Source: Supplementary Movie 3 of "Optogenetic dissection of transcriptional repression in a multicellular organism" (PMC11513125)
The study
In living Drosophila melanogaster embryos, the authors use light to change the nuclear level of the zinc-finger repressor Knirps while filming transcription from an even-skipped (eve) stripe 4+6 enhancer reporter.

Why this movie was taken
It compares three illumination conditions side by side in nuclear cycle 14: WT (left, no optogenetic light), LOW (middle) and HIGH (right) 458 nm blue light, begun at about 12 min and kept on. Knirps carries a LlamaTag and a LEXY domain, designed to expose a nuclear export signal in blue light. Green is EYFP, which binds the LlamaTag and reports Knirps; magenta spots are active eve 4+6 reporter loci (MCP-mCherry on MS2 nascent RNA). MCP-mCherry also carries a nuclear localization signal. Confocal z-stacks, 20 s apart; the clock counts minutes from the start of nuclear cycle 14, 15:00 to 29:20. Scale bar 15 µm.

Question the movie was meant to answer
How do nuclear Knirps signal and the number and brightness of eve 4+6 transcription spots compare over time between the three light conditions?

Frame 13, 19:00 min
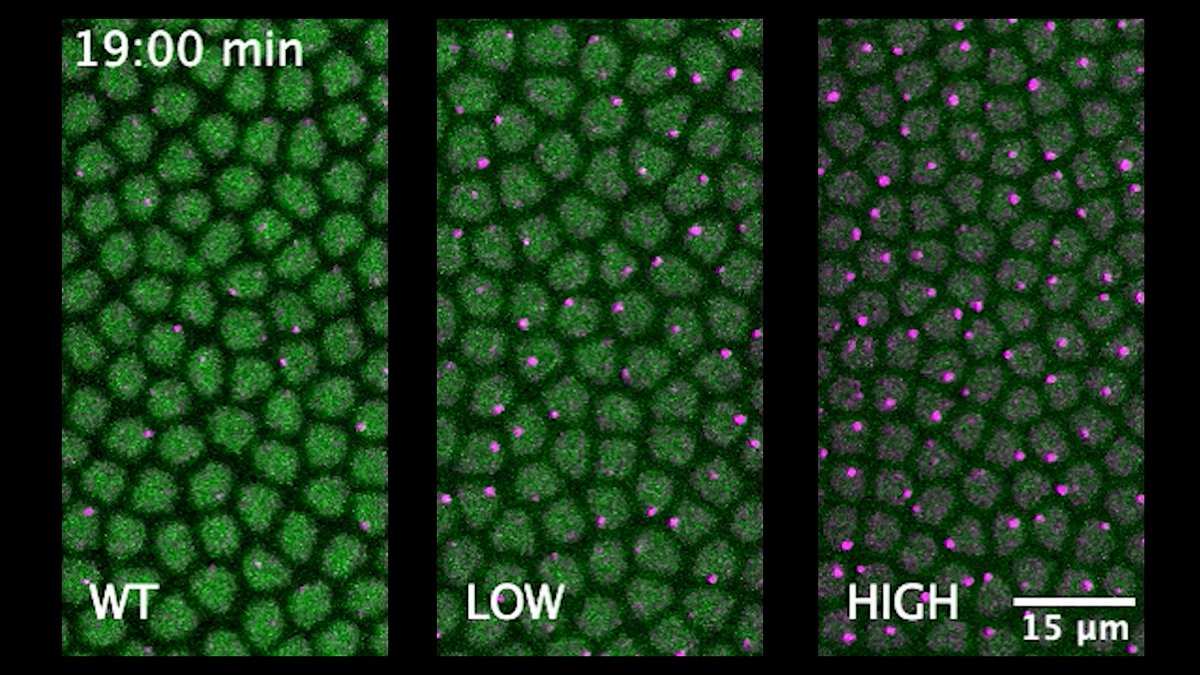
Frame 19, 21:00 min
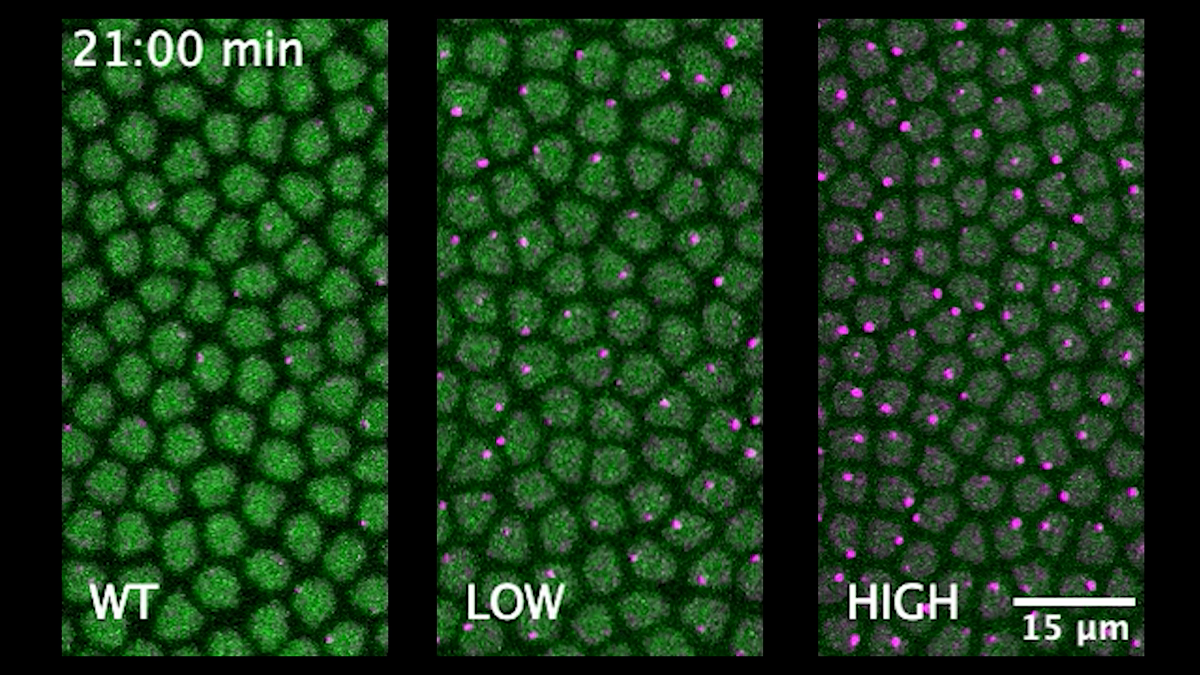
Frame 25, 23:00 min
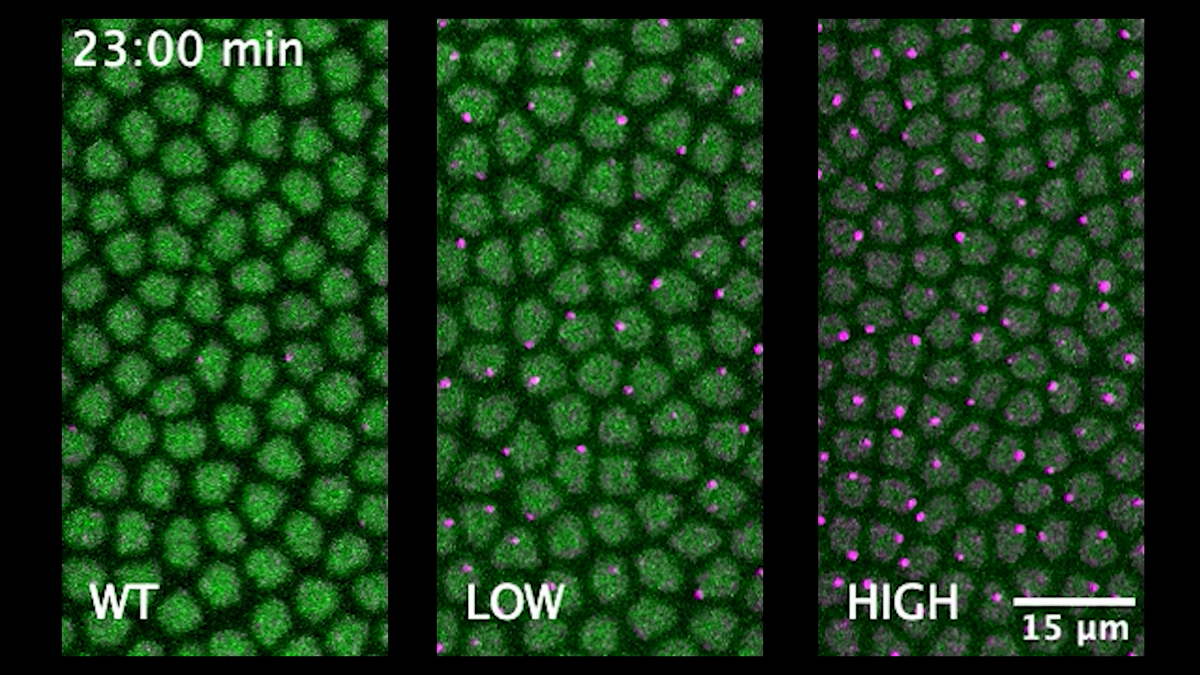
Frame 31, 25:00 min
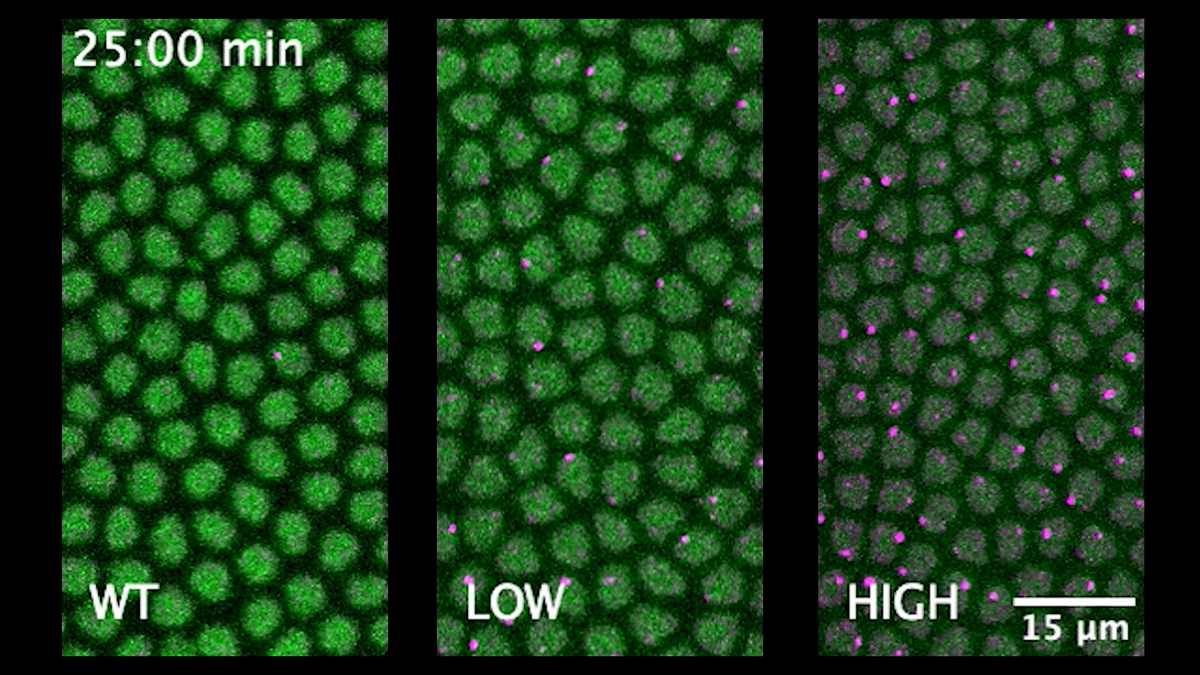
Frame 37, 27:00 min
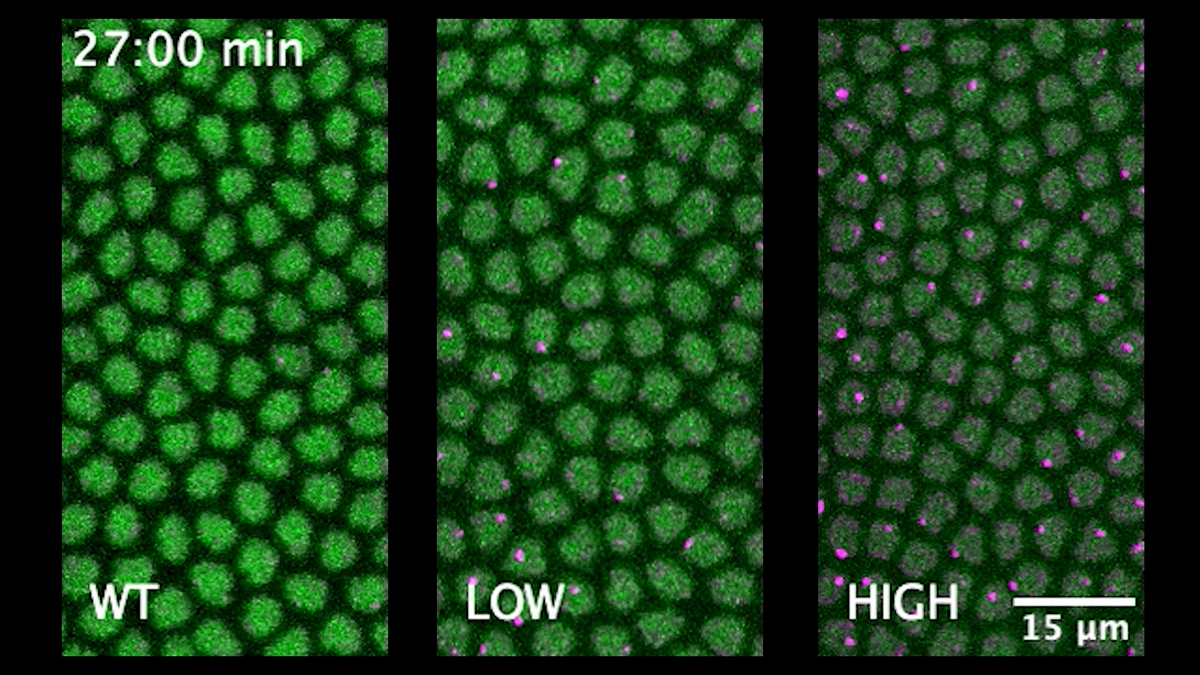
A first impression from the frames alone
The three embryos do not share one Knirps dose-response: LOW loci outlast WT loci at equal nuclear EYFP, while HIGH loci fail at a lower level. By my notes' measurements, LOW at 23:00 has the mean nuclear EYFP that WT had at 17:00. WT then lost about half of its clear loci in two minutes and half again in the next two. LOW fell only from about 52 to 31 clear loci over the four minutes after 23:00. HIGH declined from about 81 to 37 at EYFP still below WT at 15:00, when WT was widely active. If displayed EYFP is comparable, total nuclear Knirps is not the only control variable. Inference: Knirps that shuttles in blue light may bind for less time or repress less per molecule, which would explain LOW. Waning activators or another repressor could explain HIGH. The two mismatches run in opposite directions, so a simple time-dependent loss of activation does not explain both.

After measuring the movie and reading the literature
Weak light matches dark; strong-light embryo is the exception
In four of five filmed fly embryos the reporter gene shuts off at about the same displayed level of its repressor, including one in weak blue light; one strong-light embryo shuts off about 20% lower, and whether that is biology or a difference in how bright that embryo's repressor signal looks is untested.

First, what could not be tested: EYFP cannot be calibrated to Knirps between embryos from a movie, and each light condition here is one embryo. The cause of any difference is therefore inferred.

The claim is that nuclear Knirps alone does not set eve 4+6 activity: weak-light (LOW) loci outlast dark (WT) loci at equal EYFP, and strong-light (HIGH) loci fail at a lower level.

The counts hold roughly. At matched EYFP, WT at 17:00 had 55 clear spots and LOW at 23:00 had 53. But the reader then compared decline per minute, and EYFP rises more slowly in LOW. Against EYFP, near the Knirps peak, 40% of nuclei are active at 112-115 in WT, 116 in LOW, 112-115 in the no-light Movie 1, 106-111 in Movie 4 before light, and 90-92 in HIGH. Four of five embryos agree; HIGH is the exception. The LOW difference changes sign across analysis choices, HIGH does not. A small LOW right-shift remains possible (0.26 against 0.15 at EYFP 116-124, shrinking with an MCP-scaled threshold).

Is the HIGH shift biology? Movie 4 puts one embryo in dark and then strong light on one scale. Over its central band, activity at EYFP 80-90 is 0.74 dark and 0.69 in light, with overlapping intervals. Nearer the peak, however, it falls: 0.82 to 0.59 and 0.87 to 0.75 in two EYFP bins at 6-8 min, with few nuclei in the first. Reporter lag in the dark phase could contribute. So Movie 4 does not establish a shift of the HIGH size, and does not exclude a smaller one.

The paper makes this comparison in Fig. 2D: pooled over 4/4/3 embryos and background-subtracted, the curves collapse, with LOW slightly below no-light. Where its data depart, in the single embryos of Fig. 2B and the burst frequencies of Supp. Fig. 11A, HIGH is MORE active at matched Knirps, the opposite of the movie. That sign change is what embryo-level scatter in calibration would give, and I put this at about 60%.

Evidence against me: central HIGH nuclei at EYFP 82-95 lose activity over time (0.94, 0.54, 0.45, 0.26), and time carries a negative coefficient in all five embryos, with intervals excluding zero in some, though it is nearly collinear with EYFP. Waning activation or rising sensitivity is therefore open (about 25%). A plain clock is disfavoured because LOW shuts off later than WT at the same EYFP. Shuttling-weakened repression, plausible from Dorsal-LEXY, predicts the wrong direction for HIGH. Per-embryo curves split by time would decide it.

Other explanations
1) Slow loss of activation or a second repressor, or higher Knirps sensitivity after prolonged strong light (about 25%). For: points (a) and (b); with EYFP and AP held, the time coefficient is negative in all 5 embryos, and its interval excludes zero in WT, LOW and HIGH with peak >130 (per 5 min: -1.87, -1.09, -0.61), but not in HIGH with the MCP-scaled threshold, nor in Movies 1 and 4. EYFP and time correlate 0.88-0.97 and MS2 lags, so this cannot separate the two. Last HIGH points of Fig. 2D sit slightly low (about 9.7 against 10.4-11). Against a plain clock: LOW crosses 40% several minutes later than WT at the same EYFP; Fig. 3D recovers to about 0.8 within 4 min of export and Supp. Fig. 10 at both flanks.
2) Shuttling Knirps represses less per molecule (about 5%). For: rapid re-entry and effects beyond level for Dorsal-LEXY (PMC11574349); HIGH burst frequency above LOW in Supp. Fig. 11A. Against: LOW is not reliably shifted, and HIGH in the movie shifts the opposite way.
3) Heterozygous HIGH embryo with unseen untagged Knirps (about 5%). For: crosses give both genotypes. Against: authors sort by EYFP (Supp. Fig. 16). Genotype of this embryo untested.
4) MS2 lag: a 2.5 min lag moves WT left by about 10 and the others by about 4-7; it reduces but does not remove the HIGH offset.

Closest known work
PMC11513125 (opened; source, nearest): same experiment pooled and background-subtracted; reports collapse. What is left as new is only that the single HIGH embryo of the movie is left-shifted in displayed EYFP, of untested cause. PMC11574349 (opened at passages; nearest outside paper): Dorsal-LEXY export against degradation in fly embryos, FRAP evidence for rapid re-entry; same idea that level may not be the only variable, but an activator and a comparison between tags, not light doses. PMC8387026 (opened at passages): iLEXY in embryos, dark-state export, light-intensity dependence; no Knirps input-output curve. PMC11993255, PMC9019726, PMC4748110 and PMC7864633: seen in search listings, not opened.

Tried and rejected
One absolute spot threshold: biased by MCP level, replaced by several. AP position as the cause of the HIGH offset: rejected after centring on the Knirps peak. Separating time from EYFP by regression: inconclusive, too collinear. My first reading that Movie 4 excludes any light effect: narrowed, since the narrow centre shows a modest drop. Bleaching against out-of-plane export: not separable (Movie 4 total central EYFP 82 to 68 in the first minutes of light, then 66.5). First run on Movies 1 and 4 gave a code error and was repeated.

